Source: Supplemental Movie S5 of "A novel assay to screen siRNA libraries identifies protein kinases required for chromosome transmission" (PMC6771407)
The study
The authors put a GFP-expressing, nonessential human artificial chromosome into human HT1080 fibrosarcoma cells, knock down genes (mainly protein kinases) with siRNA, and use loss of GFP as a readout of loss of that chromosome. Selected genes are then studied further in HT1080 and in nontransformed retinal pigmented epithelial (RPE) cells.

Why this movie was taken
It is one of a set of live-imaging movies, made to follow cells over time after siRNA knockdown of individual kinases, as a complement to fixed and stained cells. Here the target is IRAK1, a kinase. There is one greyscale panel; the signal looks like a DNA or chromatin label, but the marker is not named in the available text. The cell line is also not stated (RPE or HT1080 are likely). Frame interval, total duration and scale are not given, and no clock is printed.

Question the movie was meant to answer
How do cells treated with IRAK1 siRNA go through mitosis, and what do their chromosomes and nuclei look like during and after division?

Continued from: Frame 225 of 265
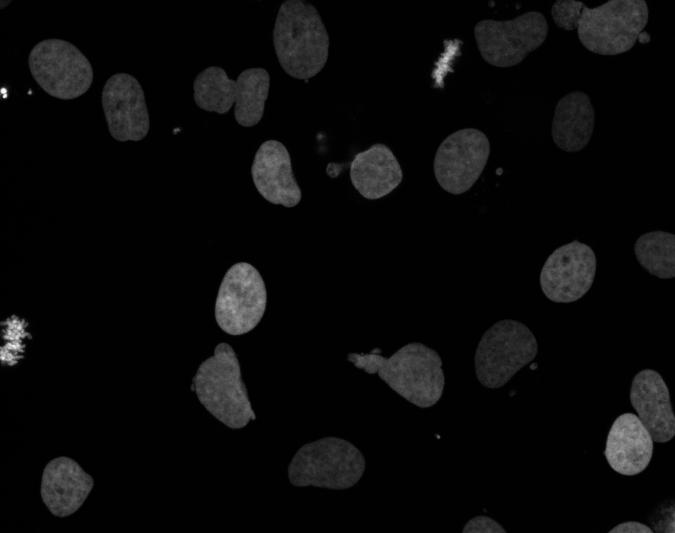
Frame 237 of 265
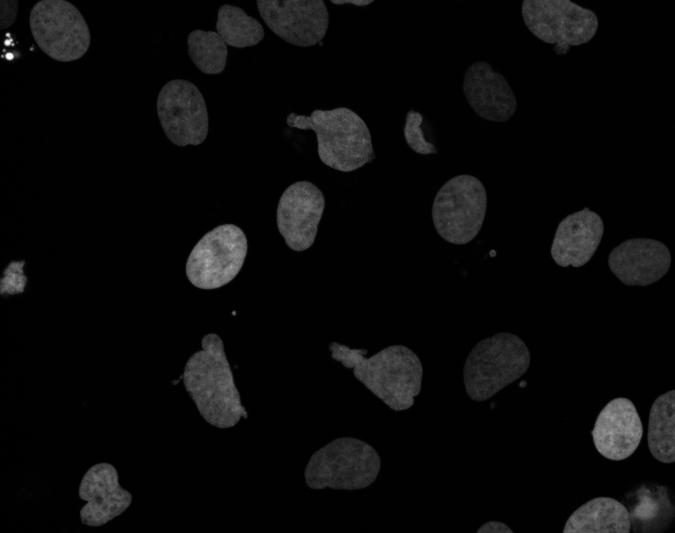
The seventh cell ends its metaphase in anaphase about 26 frames after envelope breakdown, so its checkpoint was probably satisfied and its long wait was not an arrest. Its plate first turns end-on, showing a rosette of chromosome arms, then quickly gives two compact crescents with no bridge or laggard visible in this plane. The outer daughter reaches the field edge. The other opens into a ring and then a crescent with a dim hollow, probably a cup of chromosomes around its spindle pole, and fades as chromatin begins to decondense.

The eighth cell leaves the field as a condensed mass, and a smaller, dimmer, ragged body later returns there. This is probably a daughter, but its anaphase was missed.

The ring-like body I called a bud or micronucleus proves to be the tip of a tubular extension continuous with the round nucleus, which also grows a knob at its base without condensing. The lower-left nucleus deepens a notch, while the chromatin cluster stays attached. A blurred chromatin mass at the lower-right edge could be a rounded mitotic or dying cell.

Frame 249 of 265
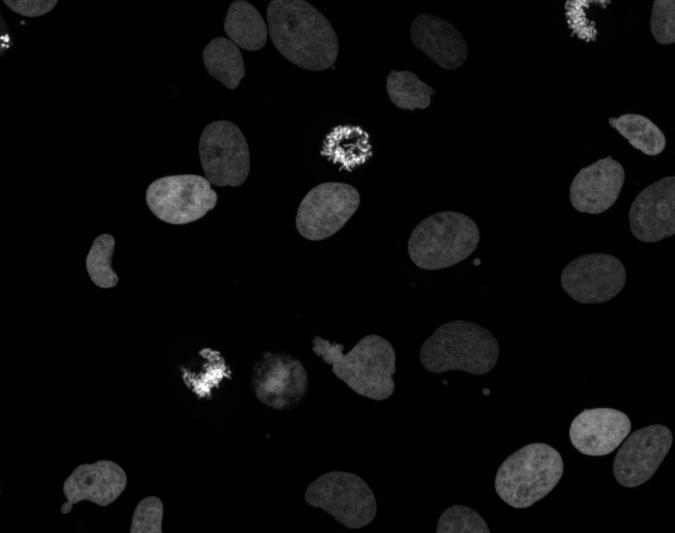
Three more cells enter mitosis, all from budded or extended nuclei. The one with the tubular extension goes first: body and extension turn granular together, so they share one cell-cycle state. The extension briefly stands out as condensed chromatin beside the main mass, then an open chromosome ring forms with no visible stray. Envelope breakdown probably freed its chromosomes for capture by the common spindle. The budded nucleus beside the chromatin-cluster cell follows, reaching a ragged, gathering mass. The upper budded nucleus becomes a condensed arc, cut off by the field edge. None reaches anaphase.

The blurred body from the lower-right edge now looks like a detached, probably dying cell: it drifts rapidly across the field, round and hazy, instead of dividing in place.

The visible daughters of the seventh and eighth cells swell and dim into early G1 nuclei, one ragged, one bean-shaped. The lower-left nucleus trades its deep notch for a stalked bud without condensing, while the chromatin cluster remains attached.

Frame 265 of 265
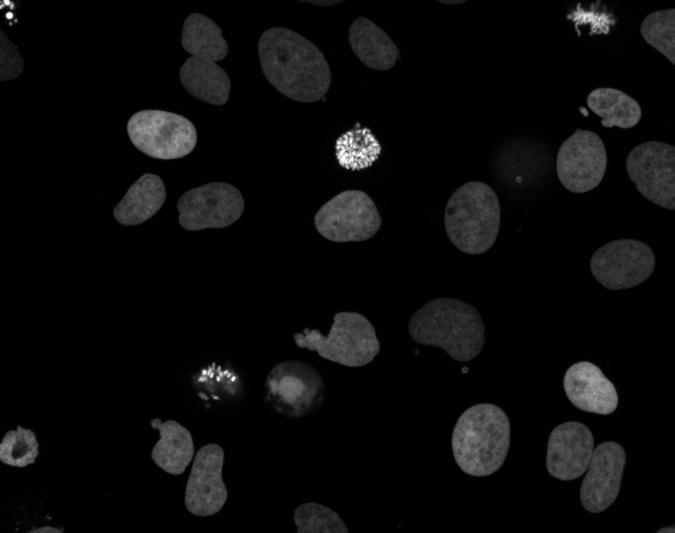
Three mitotic cells remain, and none reaches anaphase before the movie ends. The cell that had the tubular extension closes its chromosome ring into a compact rosette, probably a metaphase plate seen end-on, still unseparated about 21 frames after envelope breakdown. The upper cell turns its arc into an edge-on plate with ragged arms. The budded cell fails to hold all its chromosomes on the plate: first one short rod lies clear of it, then several, and they remain scattered to the end. Plate tilt blurs part of this mass, but discrete off-plate chromosomes fit a congression defect, which should keep the checkpoint active.

The ragged and bean-shaped G1 daughters fill out, so their shapes were largely transient. An upper-right interphase nucleus becomes lobed and ends with a small body beside it without condensing, suggesting micronuclei can arise by budding. A ring-shaped mass entering at the left dims, probably a daughter in telophase.

The chromatin cluster stays attached. Across the movie mitosis mostly completes, but nuclei are far more often misshapen than in the paper's negative-control movie. That links the shapes to this culture, not yet to IRAK1 itself, because knockdown and rescue are not shown.

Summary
These human cells mostly complete mitosis, but slowly for some, and their interphase nuclei are often misshapen. Condensing chromatin opens into a rosette, gathers into a plate and separates, then daughter nuclei swell and decondense. This fits the usual sequence of condensin compaction, spindle capture, checkpoint-controlled cohesin cleavage and envelope rebuilding, although only chromatin is visible. One sister pair is already in anaphase at frame 1 and in early G1 by 25. One cell opens its chromosomes at 61 and separates them, partly out of focus, near 81. The granule-ringed cell enters by 84, probably shows a blurred plate at 92–97 and has daughters by 118. Later cells separate at 141, 157, 174, 193 and 228, and an eighth probably does so off-field. Three final cells condense by 249 and have not reached anaphase at 265; one has chromosomes off its plate. Between divisions, nuclei fold, bud and smooth again without condensing, probably under cytoskeletal force. Many early G1 irregularities fade, whereas one chromatin cluster remains attached to its nucleus from frame 5 to 265.

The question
Partly answered. Cells in this IRAK1 siRNA movie condense, usually congress and usually divide, with no proven permanent arrest. Envelope breakdown to anaphase took 20, 12, 9, 8, 11 and 26 frames in six cells here, against 5 to 10 in six cells of the paper's negative-control movie (S9, "NC"). This suggests prolonged mitosis, but only if the frame intervals match, which is not stated. Segregation errors occur: third-cell anaphase leaves chromatin between the sets (141) that becomes a body beside one daughter (149), the sixth cell trails an arm (193), and a late cell has off-plate chromosomes (253–265). Separation looks clean in the fourth (157) and seventh (228). About 37% of sampled nuclear outlines are indented (solidity below 0.95), against 2% in the control and 4% in the PNCK movie, though the same nuclei recur in the sampling. One focal plane, few cells and no knockdown check or rescue mean that IRAK1 loss is a plausible but unproven cause.

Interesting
1. The two-lobed nucleus (77–168) condenses together and forms one plate (by 189), so lobing need not mean two nuclei or block mitosis. I am fairly confident of this, but not of its cause. Lamin and actin labels with confocal stacks, plus actomyosin inhibition or lamin rescue in control and knockdown cells, would test whether soft envelopes explain the lobing.

2. The chromatin-cluster cell never enters mitosis from 5 to 265, while many neighbours do. The attachment is clear; cell-cycle arrest is a guess, since the G1 sisters born at the start do not divide again either. Envelope rupture or DNA damage could contribute. A FUCCI reporter, p21, γH2AX, cGAS and lamin B1 staining would distinguish these.

3. Chromatin lagging in the third cell can be followed from anaphase (141) into a tiny body beside one daughter (149), which stays near that nucleus through 212 and is seen beside it again near the end. A micronucleus is probable, with fairly high confidence in the origin and less in its content. Z-stacks with centromere and envelope labels, then FISH for the artificial chromosome, would show whether it holds a whole chromosome.

